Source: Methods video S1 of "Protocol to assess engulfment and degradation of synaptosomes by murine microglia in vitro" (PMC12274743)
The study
A methods paper. Primary microglia from P2-P5 mouse pups (C57BL/6J in the protocol) are given synaptosomes, a synapse-enriched fraction of adult mouse brain, and imaged by confocal microscopy, fixed or live, to measure how cells take up and break down this cargo.

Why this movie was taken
It is the example of the live uptake assay. Synaptosomes carry pHrodo Green, a pH-sensitive dye that is brighter in acidic surroundings such as lysosomes (green). The grey image is presumably bright field and shows the cells. Synaptosomes are added at 1 µg per 100 µl in glia-conditioned medium and the slide is moved rapidly to the microscope, so the earliest moments may be missed. One panel, 5 frames. No clock is printed; the protocol recommends one frame every 15 min for 1 h (10 µm stack, 1 µm steps), which fits 5 frames, but the interval is not stated for this file. Genotype and any drug treatment are not stated for it either. Scale bar 50 µm.

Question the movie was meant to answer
Does the green signal in the microglia change while synaptosomes are present, and if so where, when and in which cells?

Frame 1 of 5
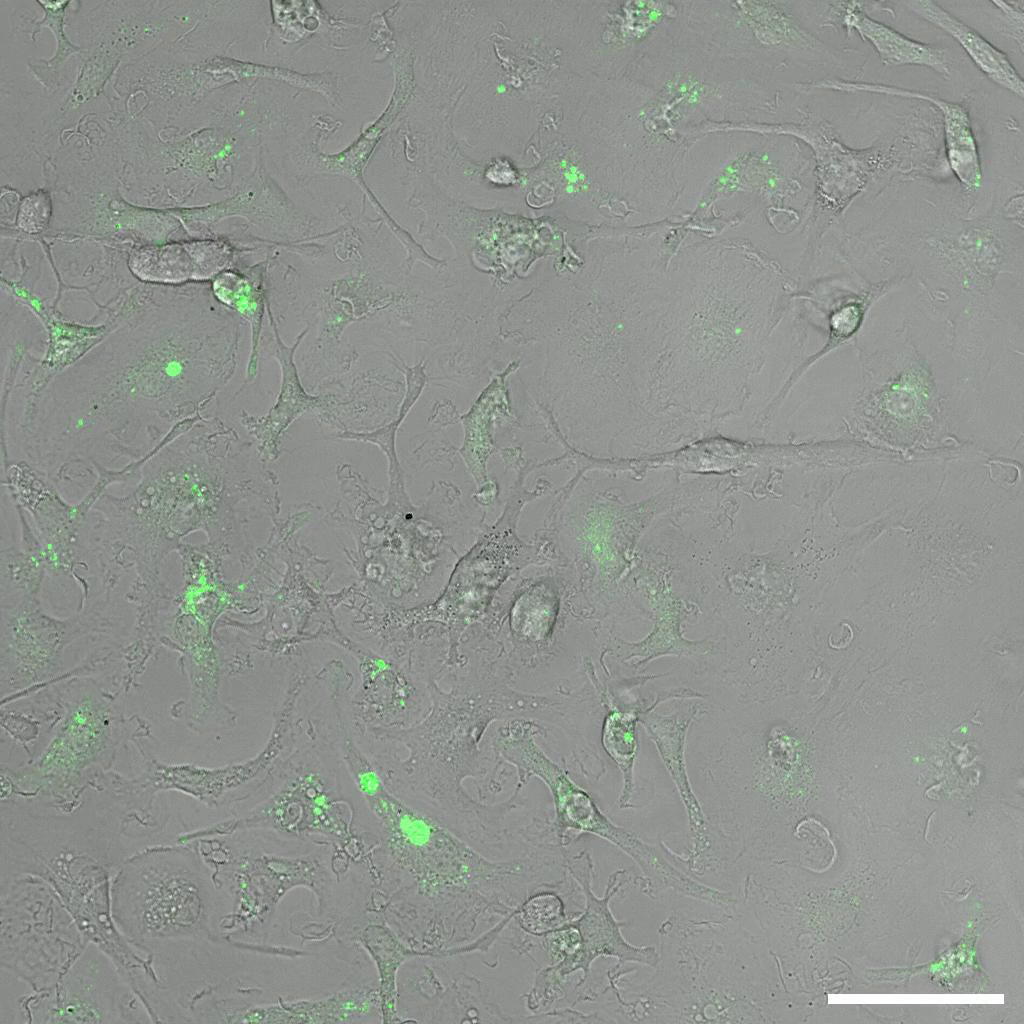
Microglia, the brain's resident phagocytes, are being fed synaptosomes, pinched-off nerve terminals that stand in for synapses awaiting removal. In other work, microglia bind such cargo through surface receptors, wrap it in actin-driven membrane and seal it into a phagosome, which proton pumps acidify as it matures and fuses with lysosomes, where hydrolases digest the contents. The pHrodo on the synaptosomes brightens as pH falls, so it mainly reports cargo that has reached an acidic compartment, and binding alone should add little. The movie asks which cells acidify cargo, and when.

The culture is already active at the first frame. Many cells hold pHrodo puncta clustered in the cell body, often beside the nucleus and among vacuoles, as expected for late endosomes and lysosomes, and one spindle-shaped cell carries two large, intense bodies, perhaps packed phagolysosomes or engulfed aggregates. Uptake probably began before imaging, although autofluorescent lysosomes or weak dye signal at neutral pH could contribute, and there is no cargo-free frame to subtract. Loading is very uneven: a heavily vacuolated cell and several rounded or elongated neighbours are nearly dark, so vacuoles alone do not mean acidified cargo. Shapes range from branched to spread and rounded, and without a lineage marker some may not be microglia.

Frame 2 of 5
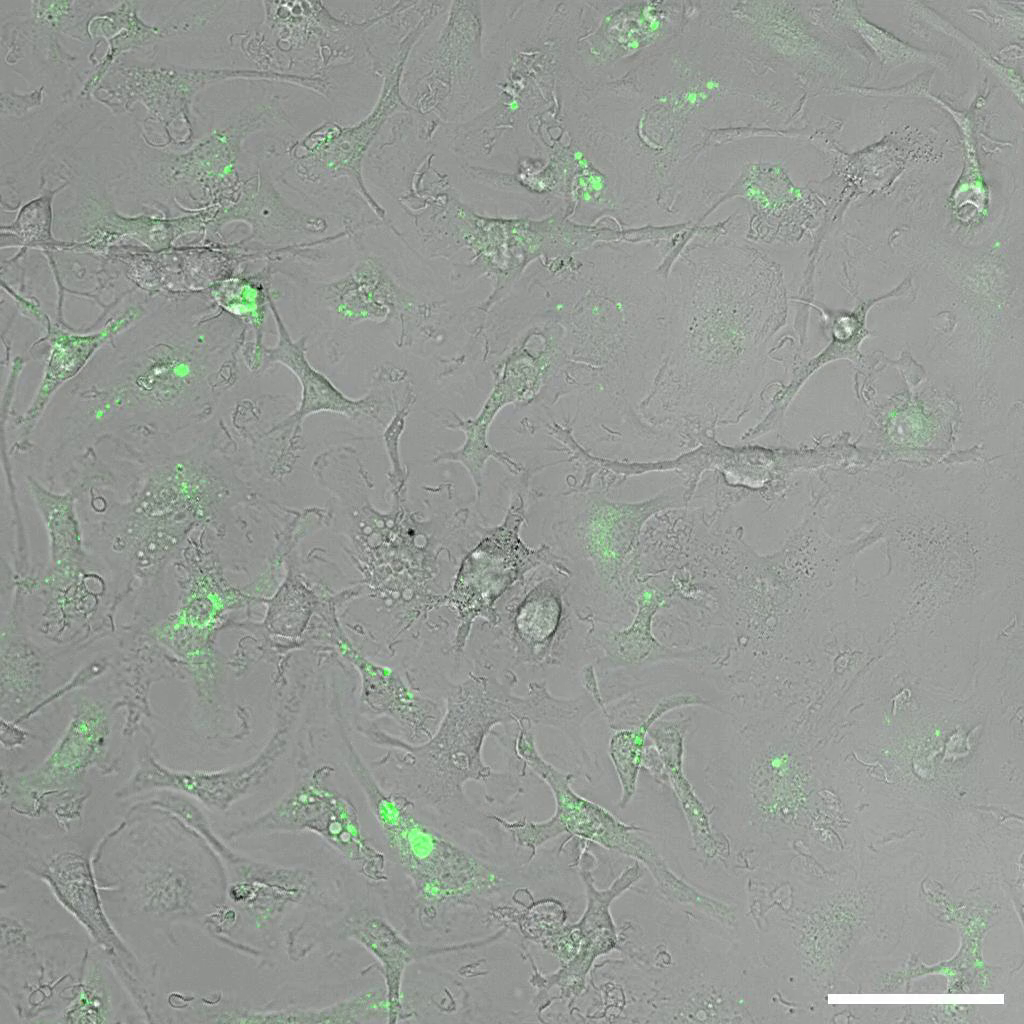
The microglia keep remodelling while more of them acidify cargo, and pHrodo rises over much of the culture: total punctate and cytoplasmic signal is up by about a quarter, unevenly from cell to cell. In the brightest spindle-shaped cell, the smaller of the two loaded bodies has closed from about 19 to 12 µm from the larger one, and weak puncta at the opposite margin have brightened into a third cluster. Dynein-driven transport toward the nucleus could explain the approach, but so could the cell shortening; the cluster may be newly acidified cargo or small puncta gathering. Elsewhere, a flattened cell that was nearly dark now has many puncta and roughly four times its earlier signal, and in two other cells puncta form a ring around the probable nucleus, where lysosomes usually collect.

The heavily vacuolated cell stays dark although its vacuoles look larger and clearer, so they are probably fluid-filled macropinosomes or lipid droplets rather than acidified synaptosome cargo. Several cells have extended, elongated or retracted processes, showing active motility. Some brightness shifts may reflect focus.

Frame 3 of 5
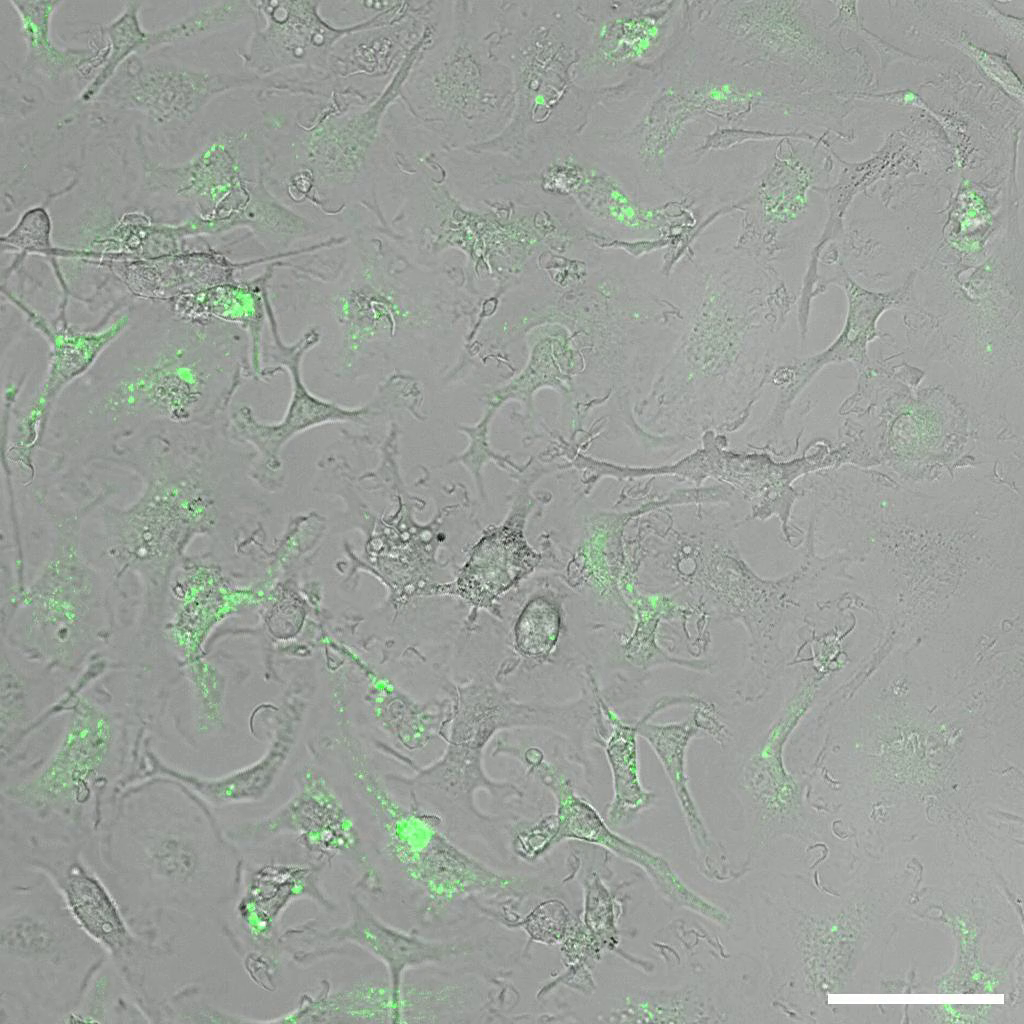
Acidified cargo is now building up across most of the culture: total pHrodo rises by roughly 40% in this interval and most regions gain, although the amount differs between cells and a change in focus could add to it. In the brightest spindle-shaped cell, the two large bodies now appear as one irregular mass beside the nucleus, about as large in area as the two together. Phagolysosomes may have fused or clustered there, though overlap in depth would look the same. Its opposite cluster has loosened into puncta, and more puncta line its thin process, perhaps newly acidified cargo or vesicles moving along microtubules.

A flattened, weakly labelled cell nearby seems to have rounded up and now carries bright bodies at its edge; a cell moving in is possible. Another cell, whose body has been moving along its own long process, now has a bright acidic body in the process behind it. The perinuclear ring in one cell has given way to puncta spread through the body and into an extending arm, so lysosomes probably redistribute as the cell changes shape. The vacuolated cell has contracted and extended processes yet stays dark, as do several branched neighbours, so motility alone does not predict acidified cargo.

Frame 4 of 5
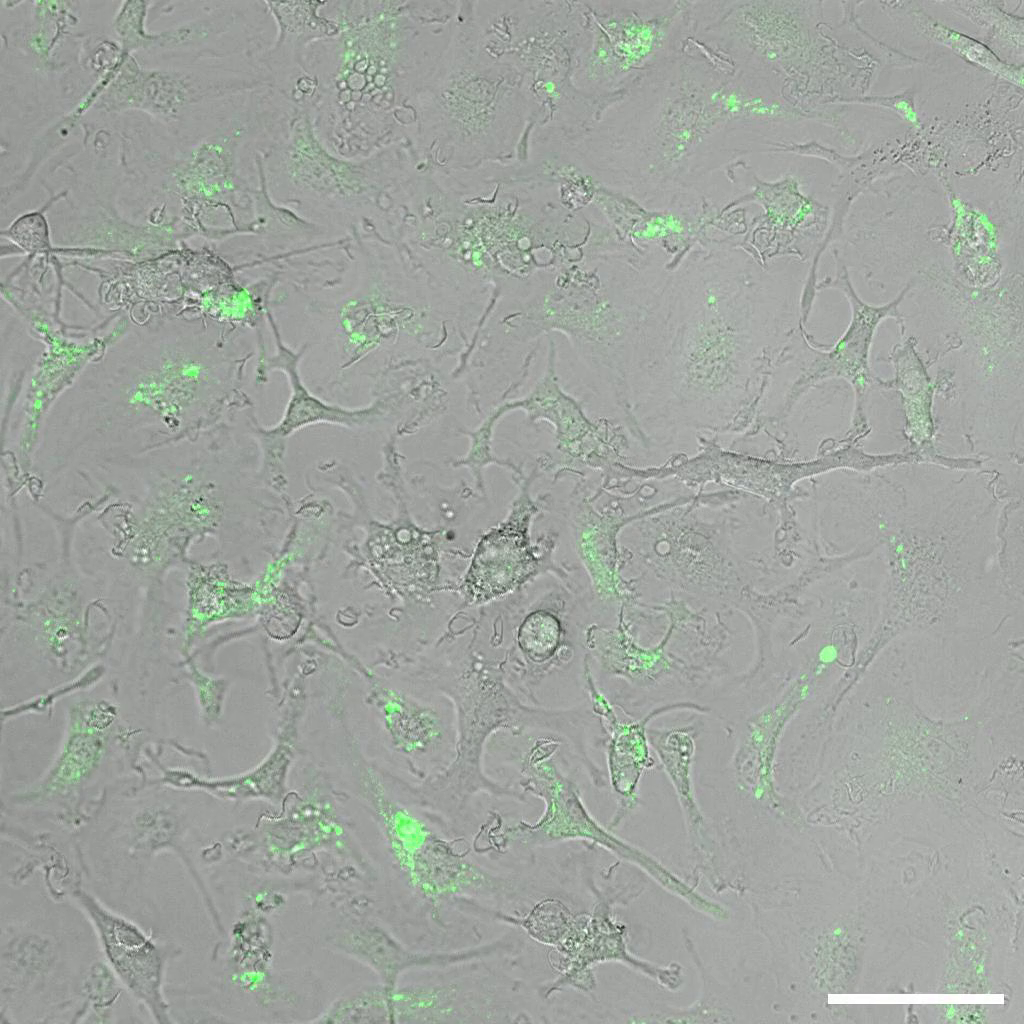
Total pHrodo holds level in this interval, with gains in some microglia offset by losses or movement out of focus in others. One clear gain is in an elongated cell that held diffuse label and a few puncta. Puncta are now brighter in its body and along its process, leading to one intense round body at a tip that was ruffled before. That body is about 4 µm across, much larger than a single synaptosome, so it probably holds an aggregate or several merged phagosomes. The row of puncta fits transport along the process, but its direction cannot be read. The cell that left an acidic body in its trailing process also brightens strongly, with label packed around its body.

A branched cell that was nearly dark now has a few puncta and about twice its earlier signal, so some low-label cells do join in late. In the brightest spindle-shaped cell the mass persists while its long punctate process remains but is fainter, through vesicles leaving it or a shift in focus. Two other cells show large clear vacuoles with pHrodo puncta beside them rather than inside, supporting separate compartments. The central vacuolated cell stays dark, and the rounded cell noted earlier gains no further signal.

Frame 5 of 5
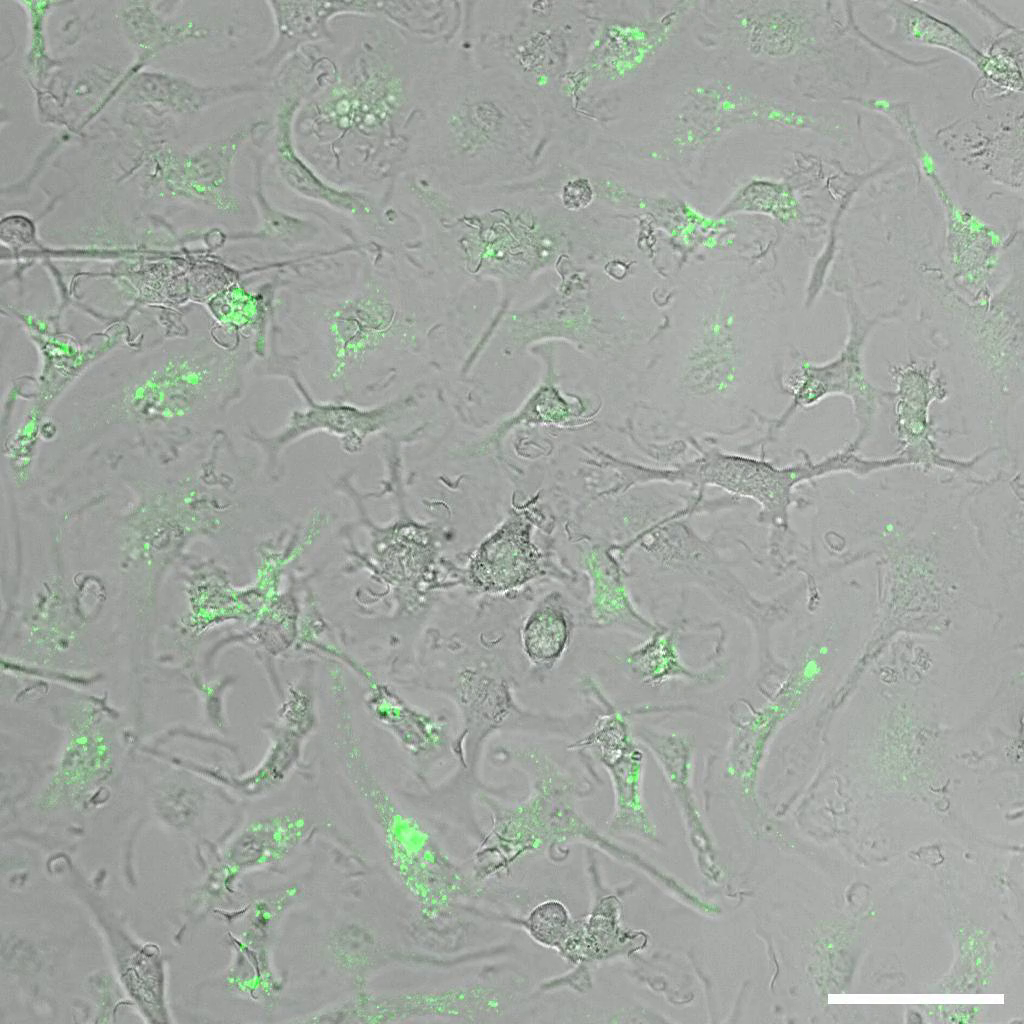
The microglia end the series with still more acidified cargo: total pHrodo rises again by about an eighth and is now roughly twice that at the start, spread over most of the culture, though part of this could be focus. The flattened cell that began nearly dark keeps gaining puncta around its nucleus. The brightest spindle-shaped cell keeps its mass beside the nucleus while distinct, rounder puncta now fill its body, from newly acidified cargo or maturing phagosomes, and the puncta along its long process are brighter. The large body at the elongated cell's tip persists but is slightly smaller and lobed, with a small body just beyond it; splitting, movement in depth or partial digestion could explain that.

The branched cell that joined in late now holds puncta in a ruffled lobe with little change in its total, so it has mostly moved its cargo. The spindle-shaped cell beside the brightest one has spread and scattered its puncta. In one vacuolated cell, some vacuoles, still up to about 5 µm across, now overlap diffuse pHrodo, weakening the case for separate compartments. The central vacuolated cell and several branched cells stay nearly dark. Acidification therefore rises overall but is very uneven between cells; pHrodo alone cannot show degradation.

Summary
Microglia take up synaptosomes into phagosomes. In other work, proton pumps and lysosome fusion then acidify these compartments, and pHrodo brightens as pH falls. Frame spacing is not stated; at the protocol's 15 min, the series would span about an hour.

In frame 1, many cells already hold puncta, so uptake probably preceded imaging. By frame 2 (about 15 min), total pHrodo is up by about a quarter and a flattened, nearly dark cell has gained puncta. The largest step, roughly 40%, comes by frame 3 (30 min), when the brightest spindle-shaped cell has its two large bodies as one mass, through fusion, clustering or overlap. The total holds level in frame 4 (45 min), as an elongated cell shows puncta along its process and a large body at its tip. It rises again by about an eighth in frame 5 (60 min).

Overall signal about doubles, in most regions, and detected puncta go from about 180 to 400. In other work, the fraction of microglia with pHrodo-labelled synaptosomes peaked at 4-6 h [PMC8304827], so a rise within the first hour is expected. Cells crawl and reshape throughout, and some stay nearly dark.

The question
Yes. pHrodo rises across the culture, though unevenly, mainly as puncta in the cell body, around the nucleus and along processes. The clearest gains are in the flattened cell (about tenfold, frames 1 to 5), the elongated cell (frames 1 to 4), a cell with acidic bodies in its trailing process (frames 1 to 4) and, more weakly, a branched cell (3 to 4) that then moves its puncta into a ruffled lobe. The brightest cell was loaded from the start; it rearranges its signal and also gains some. The central vacuolated cell stays nearly dark.

The movie does not show when uptake began, or separate new uptake from acidification of earlier cargo. Movement, focus and saturated bright bodies limit the measurement, and there is no cargo-free control or microglial marker. Degradation is not shown.

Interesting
1. One spread cell begins with a single large acidic body (frames 1 and 2) and gains many smaller puncta near its nucleus (frames 3 to 5). The body keeps its size in frame 3 while the puncta appear, and the cell's total signal about doubles. Newly acidified cargo is therefore likely, and fission of the phagolysosome alone is a poor explanation; the body's shrinkage in frames 4 and 5 still allows some. Fairly sure of the change, less of the cause. Test: faster z-stacks with a lysosomal membrane marker, pulse-chase cargo and PIKfyve inhibition.

2. Acidic bodies sit far out in processes, at the elongated cell's tip (frames 4 and 5) and along an upper cell's thin process (frames 3 to 5), whose cell body has moved away. Phagosomes may acidify locally before reaching the cell body, be carried outward, or be left behind as the body moves. Fairly sure of position. Test: track pHrodo with a pH-insensitive cargo dye, with and without nocodazole.

3. In one cell, large clear vacuoles have pHrodo beside them in frame 4 and overlap diffuse pHrodo in frame 5. Macropinosomes may be fusing with acidic cargo compartments; overlap in depth is possible. Low confidence. Test: fluid-phase dextran plus LAMP1, with bafilomycin as acidification control.

